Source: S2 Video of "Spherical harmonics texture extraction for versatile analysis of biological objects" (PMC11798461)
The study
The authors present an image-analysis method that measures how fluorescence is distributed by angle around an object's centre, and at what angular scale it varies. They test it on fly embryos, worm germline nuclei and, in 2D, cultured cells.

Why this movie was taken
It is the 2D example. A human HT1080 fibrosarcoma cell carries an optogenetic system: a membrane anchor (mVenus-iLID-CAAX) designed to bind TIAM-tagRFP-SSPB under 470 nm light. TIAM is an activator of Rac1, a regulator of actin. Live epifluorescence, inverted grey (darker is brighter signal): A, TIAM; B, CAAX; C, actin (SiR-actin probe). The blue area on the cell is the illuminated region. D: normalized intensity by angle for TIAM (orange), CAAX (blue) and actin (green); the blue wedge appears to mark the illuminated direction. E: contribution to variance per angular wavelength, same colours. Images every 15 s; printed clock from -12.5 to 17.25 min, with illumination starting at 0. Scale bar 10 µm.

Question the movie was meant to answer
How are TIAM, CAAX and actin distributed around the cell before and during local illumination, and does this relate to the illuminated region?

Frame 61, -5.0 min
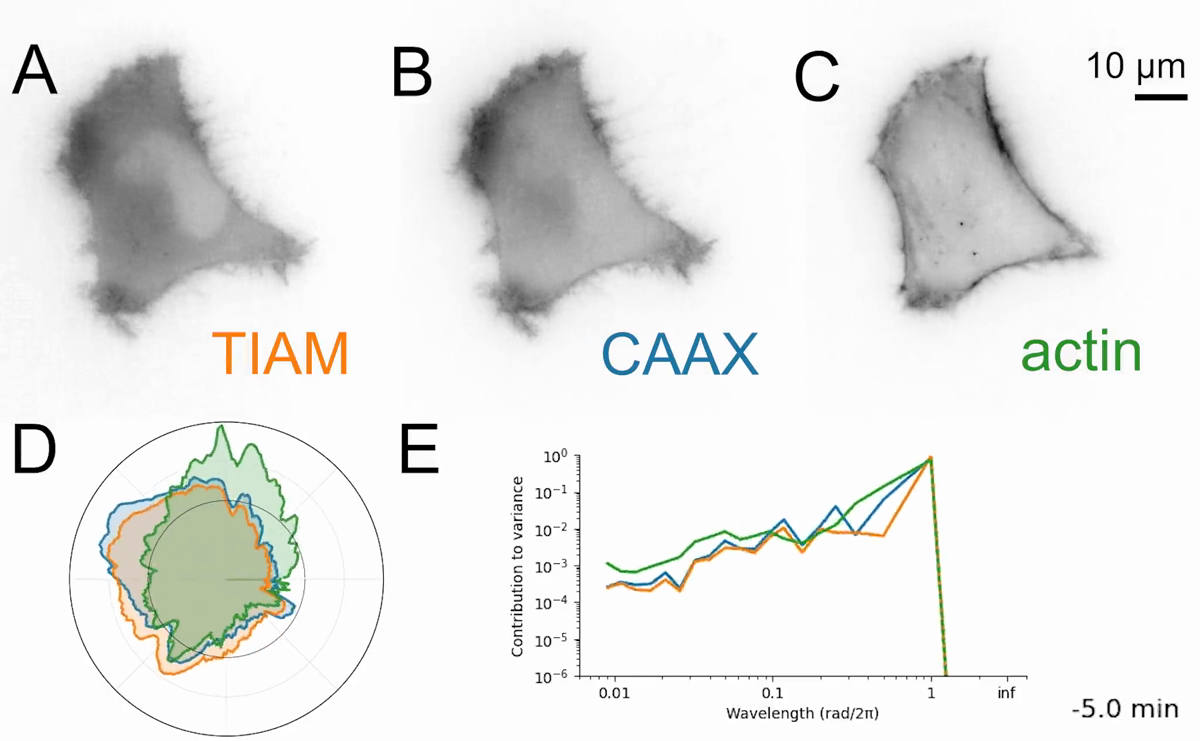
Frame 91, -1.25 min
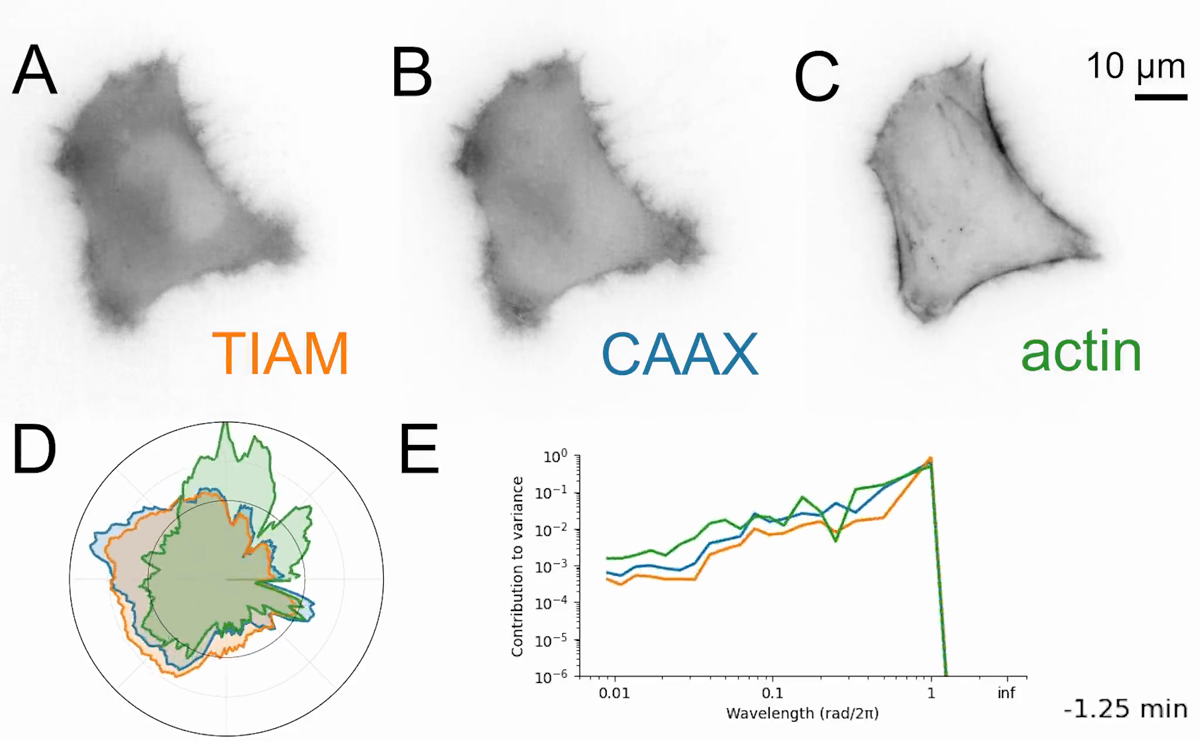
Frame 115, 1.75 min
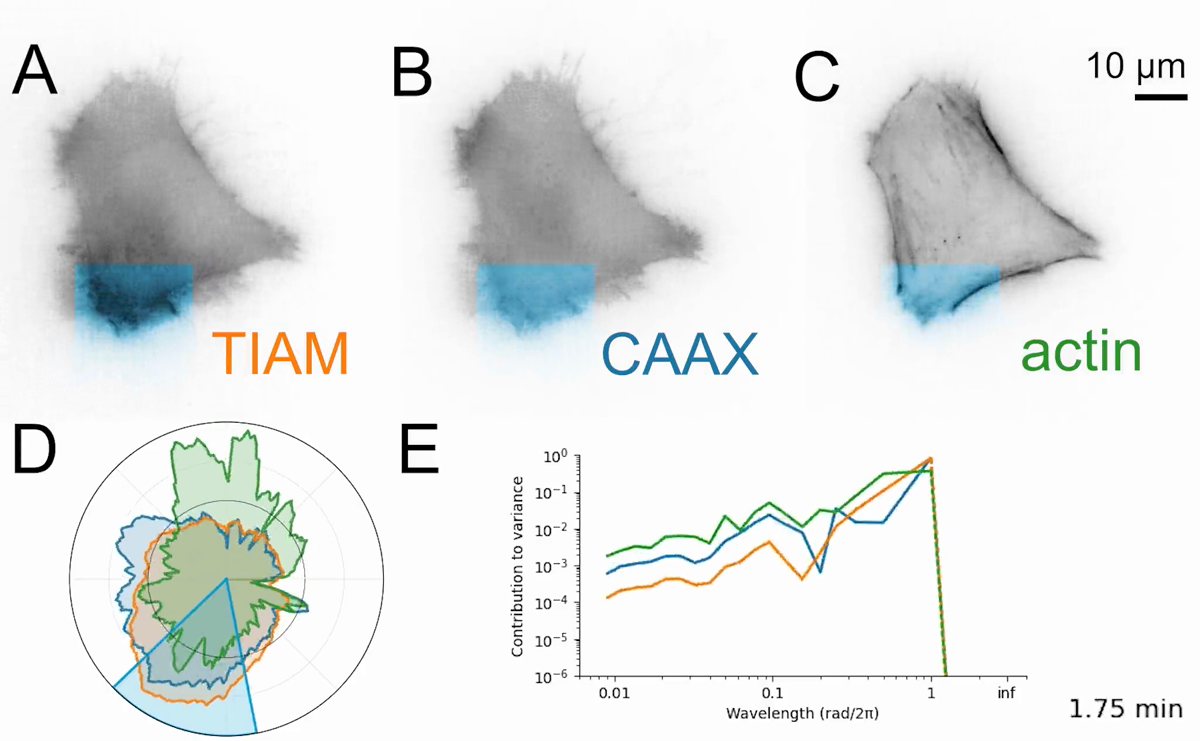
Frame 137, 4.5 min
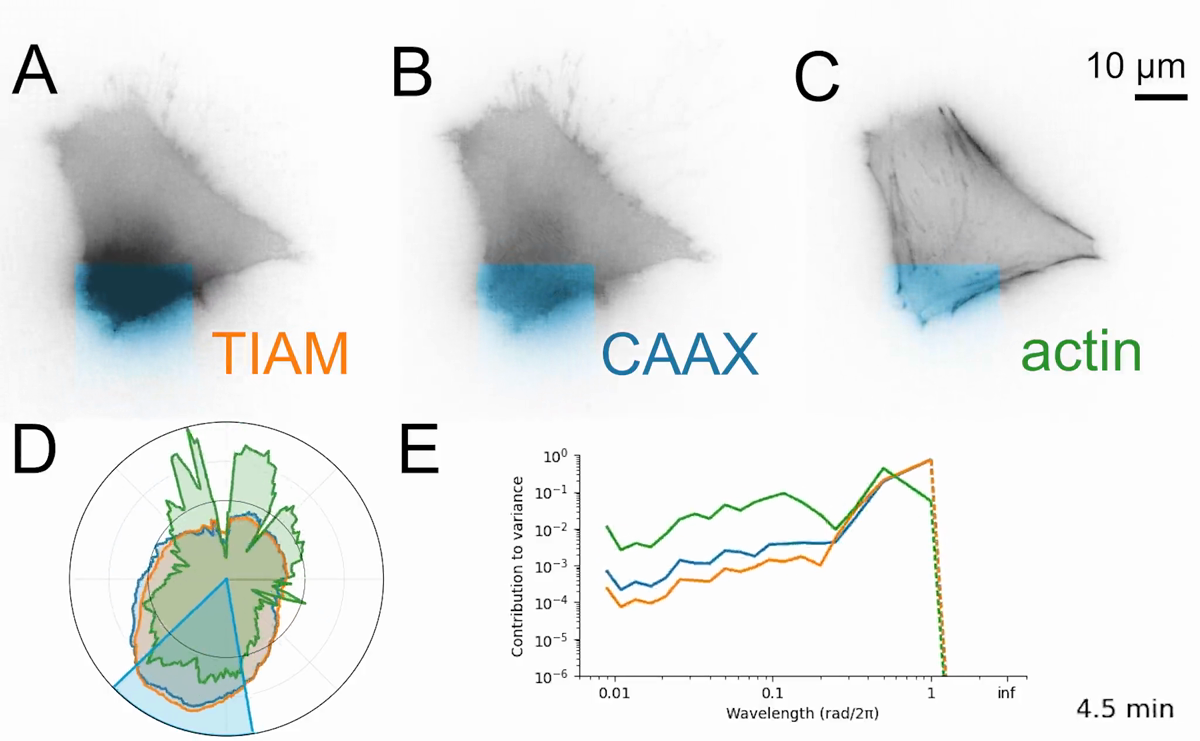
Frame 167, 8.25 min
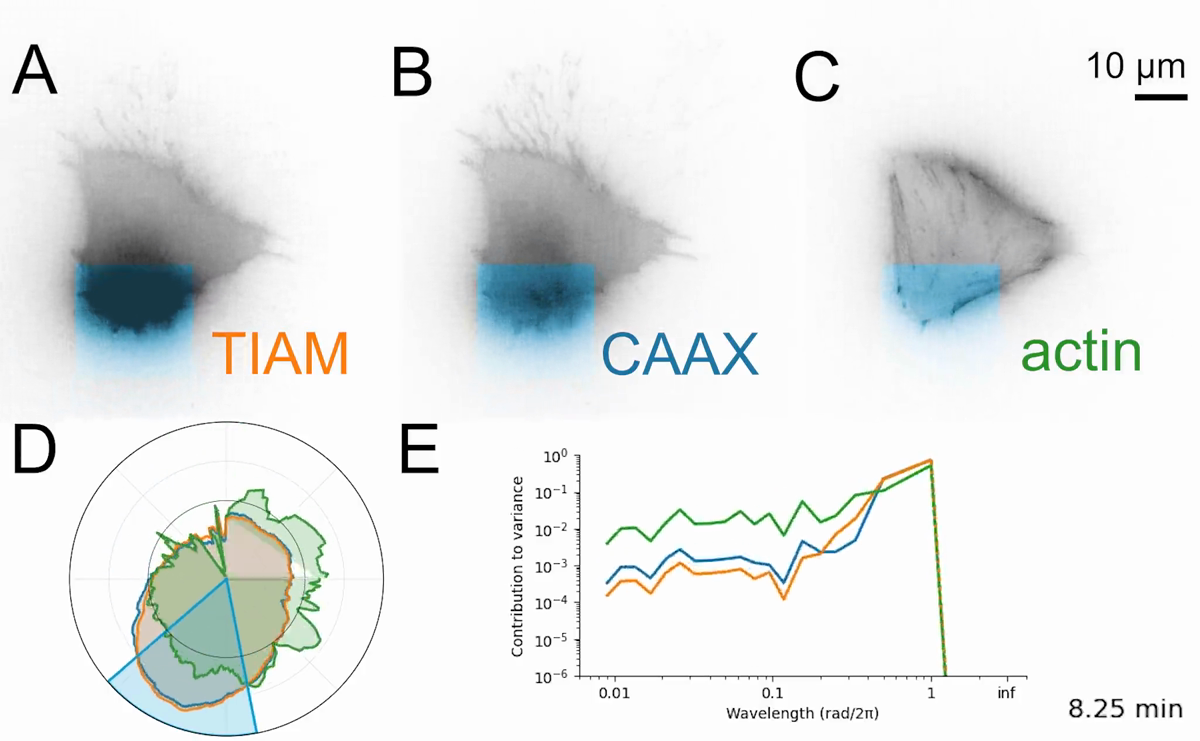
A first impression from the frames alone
The first membrane sheets flank the lit corner rather than its tip, and collapse while TIAM is still accumulating. Seen: thin TIAM-bearing membrane spreads on the outer side of the corner and, from about 0.75 min, past the concave actin cable, partly outside the lit box. It narrows to spikes by 2.5-3.5 min and is nearly gone by 4 min, while the TIAM core darkens until the display saturates and its halo widens. Established: the Rac1-WAVE-Arp2/3 pathway can be limited by feedback. Inference: output may respond to a rise or gradient of recruited TIAM rather than its level, giving an adapting pulse at the edge of the activated zone; or high TIAM may sequester Rac1 or exceed an optimum; or the sheet may fail because it lacks adhesion.

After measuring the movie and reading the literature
Light-triggered membrane sheets beside corner are brief
In one cell, lighting a corner to recruit a Rac1 activator was followed within about a minute by thin membrane sheets on both sides of that corner that had mostly gone by four minutes, but the activator, measured against its membrane anchor, had levelled off by then, the lit edge kept ruffling, and a brief sheet was also seen elsewhere before any light.

The tests that would settle the mechanism (Rac1-GTP or WAVE reporter, adhesion marker, height, more cells) cannot be run here. This is one cell, two flanks, no second movie.

What is seen: within about 0.75 min of lighting the lower corner, thin sheets carrying TIAM and the CAAX anchor spread from both sides, partly outside the lit box. With the main setting the right sheet reached 32 px beyond the actin cable at 3.0 min, against 15.7+/-1.6 before light, and was back to 16 px at 4.0. The left reached 27 px at 1.25 min from 7. Over eight settings and two channels the left exceeded every pre-light value in 16 of 16, the right clearly in 12 of 16, an unlit margin in 0 of 16. The tip did not advance in CAAX (0 of 8) but did slightly in TIAM (5 of 8), so 'flanks rather than tip' is mostly, not fully, supported. By area count the right sheet is still raised at 4 min.

What fails: the lit margin does not shut down; after a dip at 2.5 min it extends again and ruffles to the end. The contrast with mounting TIAM is largely a display effect: the core is saturated and the anchor darkens too. In unsaturated cell body near the box, TIAM relative to CAAX peaks by 0.25-1 min and then falls (2 of 2 zones). Beside the right sheet TIAM rises about 15% and stays flat, with no proven enrichment over CAAX. One strip, under the right sheet, goes the other way: its ratio rises slightly from 4 min.

A near-step in TIAM leaves open that protrusion answers the rise, not the level. Lagged correlations allow this, but the flanks need different lags, 1 and 3 min, and each is a single event. High-dose inhibition is unlikely, since the most loaded margin keeps ruffling. One unlit sheet at the right tip spread and folded before light, so brief sheets also arise in this cell without illumination.

The simplest account, about even odds, is Rac1-driven sheets that fail to stick, fold back, and are lost as the cell starts to contract at about 1.75 min. Adhesion failure and folding are inferred. The nearest paper opened shows local Rac1 extension then ruffling in PC-3 cells; rate-not-level control is also published. What remains is flank placement and short life. The source paper only infers ruffling and lamellipodia, and Fig 6 has no image between 0 and 4 min.

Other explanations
1. Output follows the rise, not the level, of recruited TIAM (adapting), about 0.25. Not refuted. FOR: TIAM/CAAX is nearly a step, done by 0.25-1 min; at a lag, sheet width correlates with dTIAM/dt (left 0.76 at 1.0 min; right 0.69 at 3.0 min); rate-driven edge velocity is published. AGAINST: at zero lag width vs dTIAM/dt is -0.08 (right) and -0.14 (left); the two flanks need different lags; one event each in smoothed, autocorrelated traces, so lagged correlations carry little weight; the lit margin keeps ruffling.
2. Excess TIAM sequesters Rac1 or passes an optimum, about 0.05. FOR: width falls against TIAM level at a lag (right -0.79 at 3.5 min, left -0.85 at 2.0), with the same weakness. AGAINST: flank TIAM is only about 1.15-fold above baseline and flat; the most loaded margin still ruffles.
3. Whole-cell contraction or rear retraction pulling membrane in, about 0.12 alone. FOR: area loss begins near the left collapse. AGAINST: right sheet at low thresholds.
4. Spontaneous protrusion cycling sets the onset, about 0.06. FOR: 1 unlit sheet before light. AGAINST: left exceeds all earlier values in 16 of 16 settings, right in 12 of 16 clearly.
5. Artefact, about 0.02 for the sheets' existence. Saturation and haze do distort the TIAM contrast.

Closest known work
Nearest, PMC4029798 (opened): local PA-Rac1 in PC-3 cells; a thin sheet extends after 1-4 min, is maximal at 5-6 min, then curls up and ruffles while light lasts. Same: extension then ruffling under constant light. Left as new: sheets on the flanks, partly outside the box, gone by about 4 min, with the recruited GEF imaged; seen in 1 cell.
PMC10297213 (opened): model and biosensor data, edge velocity follows rate of GTPase activation; protrusion stalls at maximal activity. Same as the first reader's inference; no GEF step.
PMC8942371 (opened): HT1080, local PA-Rac1 enhances and prolongs protrusions and raises traction; Rac1-GTP nadir limits protrusion. Same cell line; brief activation of Rac1 itself.
PMC6240110 (opened): TIAM-CRY2 gradients; Rac1 output does not follow the GEF map, beta2-chimaerin GAP at the edge. No flank sheet collapse in passages read.
PMC8042924 (opened): PA-Rac1 ruffles lifting off from lamellipodia.
PMC10393062 (opened in passages): local iLID-TIAM1 in endothelial cells; no flank-first sheets in passages read.
Abstract only: PMC10272187.

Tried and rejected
Fixed-threshold edge: did not fall back, because haze mimics a growing sheet; replaced by gradient edges, checked by overlay. Area count: left 894 px2 at 1.5 min (at most 25 before light) to 98 at 5.5; right 832 at 3.0, still 543 at 4.0 against at most 257 before light, so by this measure the right did not return to baseline. Core TIAM as dose: saturated. TIAM/CAAX reference: 470 nm bleaching of mVenus would raise it; display offset and linearity unknown. My first draft used zero-lag correlations and a 2.5 min velocity peak to reject the rate idea; the lag and threshold tests do not support that rejection, so it is withdrawn. The draft's firm claim that the flanks are asynchronous is also withdrawn: it depends on the threshold. Literature search covers open titles and abstracts only.

